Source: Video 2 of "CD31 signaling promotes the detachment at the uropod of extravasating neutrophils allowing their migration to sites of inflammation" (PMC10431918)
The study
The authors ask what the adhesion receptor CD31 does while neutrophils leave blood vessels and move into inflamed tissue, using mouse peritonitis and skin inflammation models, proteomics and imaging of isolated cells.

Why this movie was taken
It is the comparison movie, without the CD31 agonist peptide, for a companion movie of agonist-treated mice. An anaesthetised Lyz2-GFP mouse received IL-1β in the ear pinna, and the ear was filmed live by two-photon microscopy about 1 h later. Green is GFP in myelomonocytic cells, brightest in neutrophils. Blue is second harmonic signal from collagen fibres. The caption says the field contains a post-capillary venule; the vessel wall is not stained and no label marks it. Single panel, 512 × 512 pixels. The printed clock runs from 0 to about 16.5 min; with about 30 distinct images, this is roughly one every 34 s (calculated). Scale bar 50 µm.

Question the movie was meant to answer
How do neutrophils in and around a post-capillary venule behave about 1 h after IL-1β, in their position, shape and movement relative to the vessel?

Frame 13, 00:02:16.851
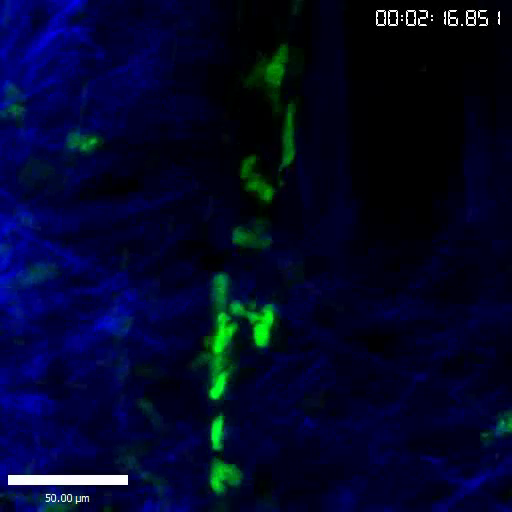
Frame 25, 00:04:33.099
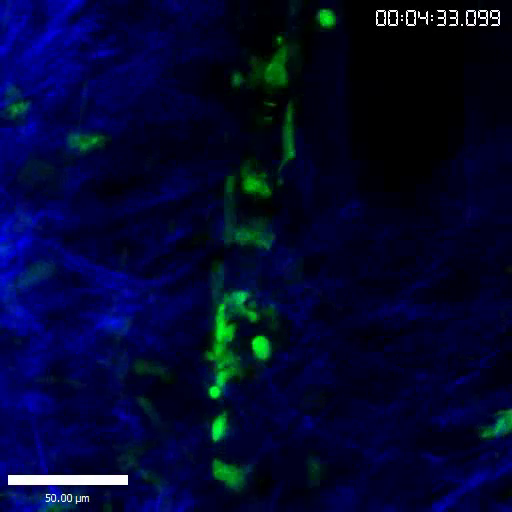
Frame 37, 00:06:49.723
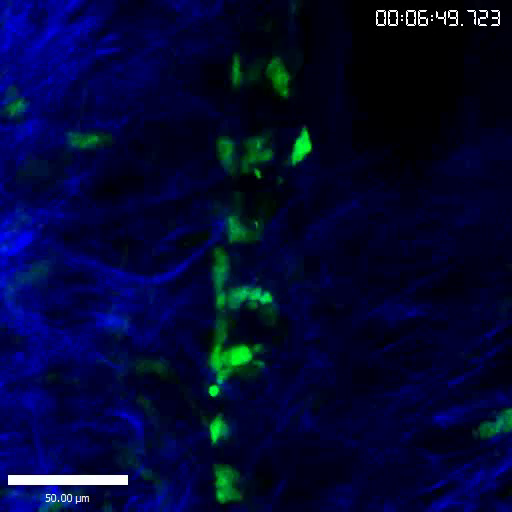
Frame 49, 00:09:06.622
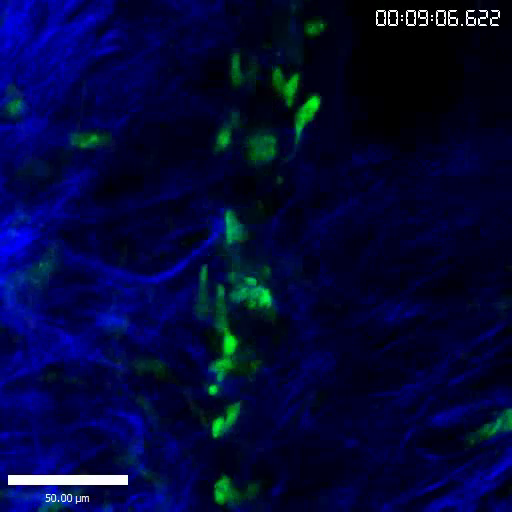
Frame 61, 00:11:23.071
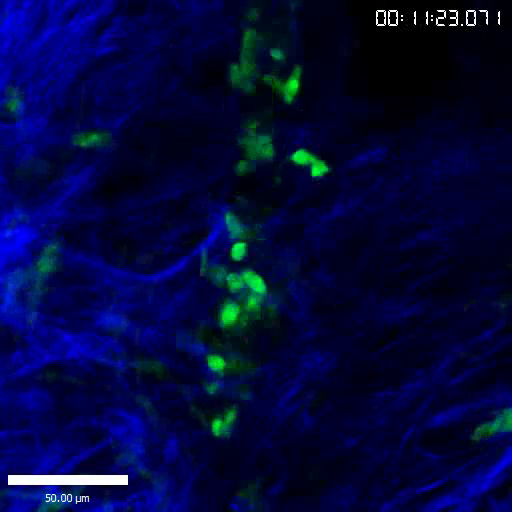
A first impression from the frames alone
Neutrophil leaves a fixed GFP speck at its first anchor, then tethers at a second point about 9 µm away. Seen: the first tail (2:16 to 4:33) ends at one point. When the tail is drawn in, a small speck stays there, and a faint spot is still at that point around 9:06, after the cell has moved off. The later tail, about which the body swings from 11:57 to 16:29, ends roughly 9 µm farther along the wall, so this is not one continuous anchor. Known: extravasating leukocytes can stretch and shed uropod membrane, and migrating neutrophils can leave membrane trails. Inference: the same cell probably anchored and released at least twice, shedding a fragment the first time but not visibly the second. A shed fragment could mark a failed exit site or carry signals to later cells.

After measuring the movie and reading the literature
One bent neutrophil tether, not two anchors
In one neutrophil, a small green dot left at a mouse vessel wall is real, but a faint strand joins it to the cell's tail in 14 of 17 later images, so it looks like the swollen tip of one bent tail and not a fragment dropped before the cell anchored again elsewhere.

When a neutrophil leaves a venule its front moves into tissue while its rear, the uropod, stays stuck to the wall. The reader thought one such cell left a green dot at a first anchor and later hung from a second, and proposed two anchoring events with shedding between.

First, what cannot be tested: the movie is a flat projection without depth or membrane, wall or adhesion labels. Whether the dot is inside the wall, whether the strand described here is membrane and whether its bend is an exit pore all remain untested. Everything rests on one cell.

The dot is real. It is the round end of the first tail, is covered while the body comes back over it, and reappears in place. It shifts only as far as the tissue drifts, and lasts to frame 85, longer than reported. It fades, but one of two reference cells fades too.

The two-anchor reading is not supported. If the first anchor had been released when the tail was drawn in, nothing should join dot and later tail. I compared the path between them with the same path at four places farther down the wall. It was stronger than all four in 14 of 17 images, including 12 of 12 from frame 34 to 67, and the median of frames 61-70 shows the tail curving down to the dot. The simplest account is one tail with a swollen tip, bent about 7 µm away, the body swinging about the bend.

Several measurements go against this. The link is nearly lost at frames 37 and 49; a second test, of side-to-side contrast, fails at 40 and 49; and the link is absent in all three images from 70 to 76, before a faint one returns at 79 and 82. Compression explains part of that gap but not frame 70, where the dot is still clear. A late break that leaves a true fragment is therefore a serious alternative, about 0.3.

Nothing in the other movies settles it. The agonist movie is too crowded and the two 3 h movies too coarse. A second fixed knob in the same movie may be similar.

The paper appears to use this tether in Figure 4A as its example of delayed detachment, without describing dot or bend. PMC6456621, which I opened, already reports elongated rears that deposit particles, and exits used by successive neutrophils. What remains new is the shape of one tether, plus one later neutrophil reaching its root. Overall: a real structure, probably misread, of modest interest.

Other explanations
1. Reader's version: first anchor released with shedding when the tail is drawn in, then a second anchor (about 0.13). For: link only 3.6-4.3 levels at frames 37 and 49. Against: link above controls in 12 of 12 images after that moment, 34-67.
2. Late severing of the one tether at about frame 70 (12:31-13:05), leaving a true fragment (about 0.3, compatible with the best account before frame 70). For: 0 of 3 linked images at 70-76, and at frame 70 the speck is still about 31. Against: the codec flattens the speck itself at 73-76; a path returns in 2 of 2 images at 79-82.
3. Unrelated dim wall cell or debris touched by the tail (about 0.1). For: tissue-fixed, persistent; other static dim spots exist in the field. Against: round, at the tail's end from its first clear view, strand ends on it.
4. Compression remnant or repeated frame (under 0.03). Against: seen across independently coded images, drifts with tissue. Block edges do shape its outline late.
5. Luminal halo mimicking the link (about 0.08). Against: the same path elsewhere on the wall is lower in 14 of 17 images. For: luminal cells lie close, as at frame 40 where the ridge test fails.

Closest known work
Nearest opened: PMC6456621 (passages), two-photon neutrophil extravasation: elongated cells deposit microparticles at the trailing edge, length rises and falls until retraction, several neutrophils use the same exit, three leaving after a first one elongated for over 20 min. Left as new here: only the bend-plus-bulb shape of one tether, not found in the passages read.
PMC13694715 (passages): GFP+ neutrophil fragments about 2 µm in radius and tethers counted in WT and Gpr84-/- venules; long tails retained beneath endothelium. Differs: TNF, confocal, knockout.
PMC7806483 (passages): elongated uropods detach into vesicle trails in vitro.
PMC10431918: the source.
Hyun 2012 (J Exp Med) was not reached in searches; known only through citing papers, and may show this geometry.

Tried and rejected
Brightest-pixel tracking of the speck jumped to luminal cells or the body in several images; those rows not used. Drift as the cause of two apparent anchors: rejected, a few pixels against about 17 px, both points visible in the same images. Whole-region SHG registration gave implausible late jumps (-22 px) on the right and was ignored there. Bend position at frames 10-31 was dominated by the body and is not evidence for an early bend. Bleaching comparison rests on one cell; a second disagreed. Fixed-dot detector in Video 3: no hits, uninformative. The detector also found many static spots in Video 2, mostly in stroma, so persistence alone does not identify the speck as neutrophil material.

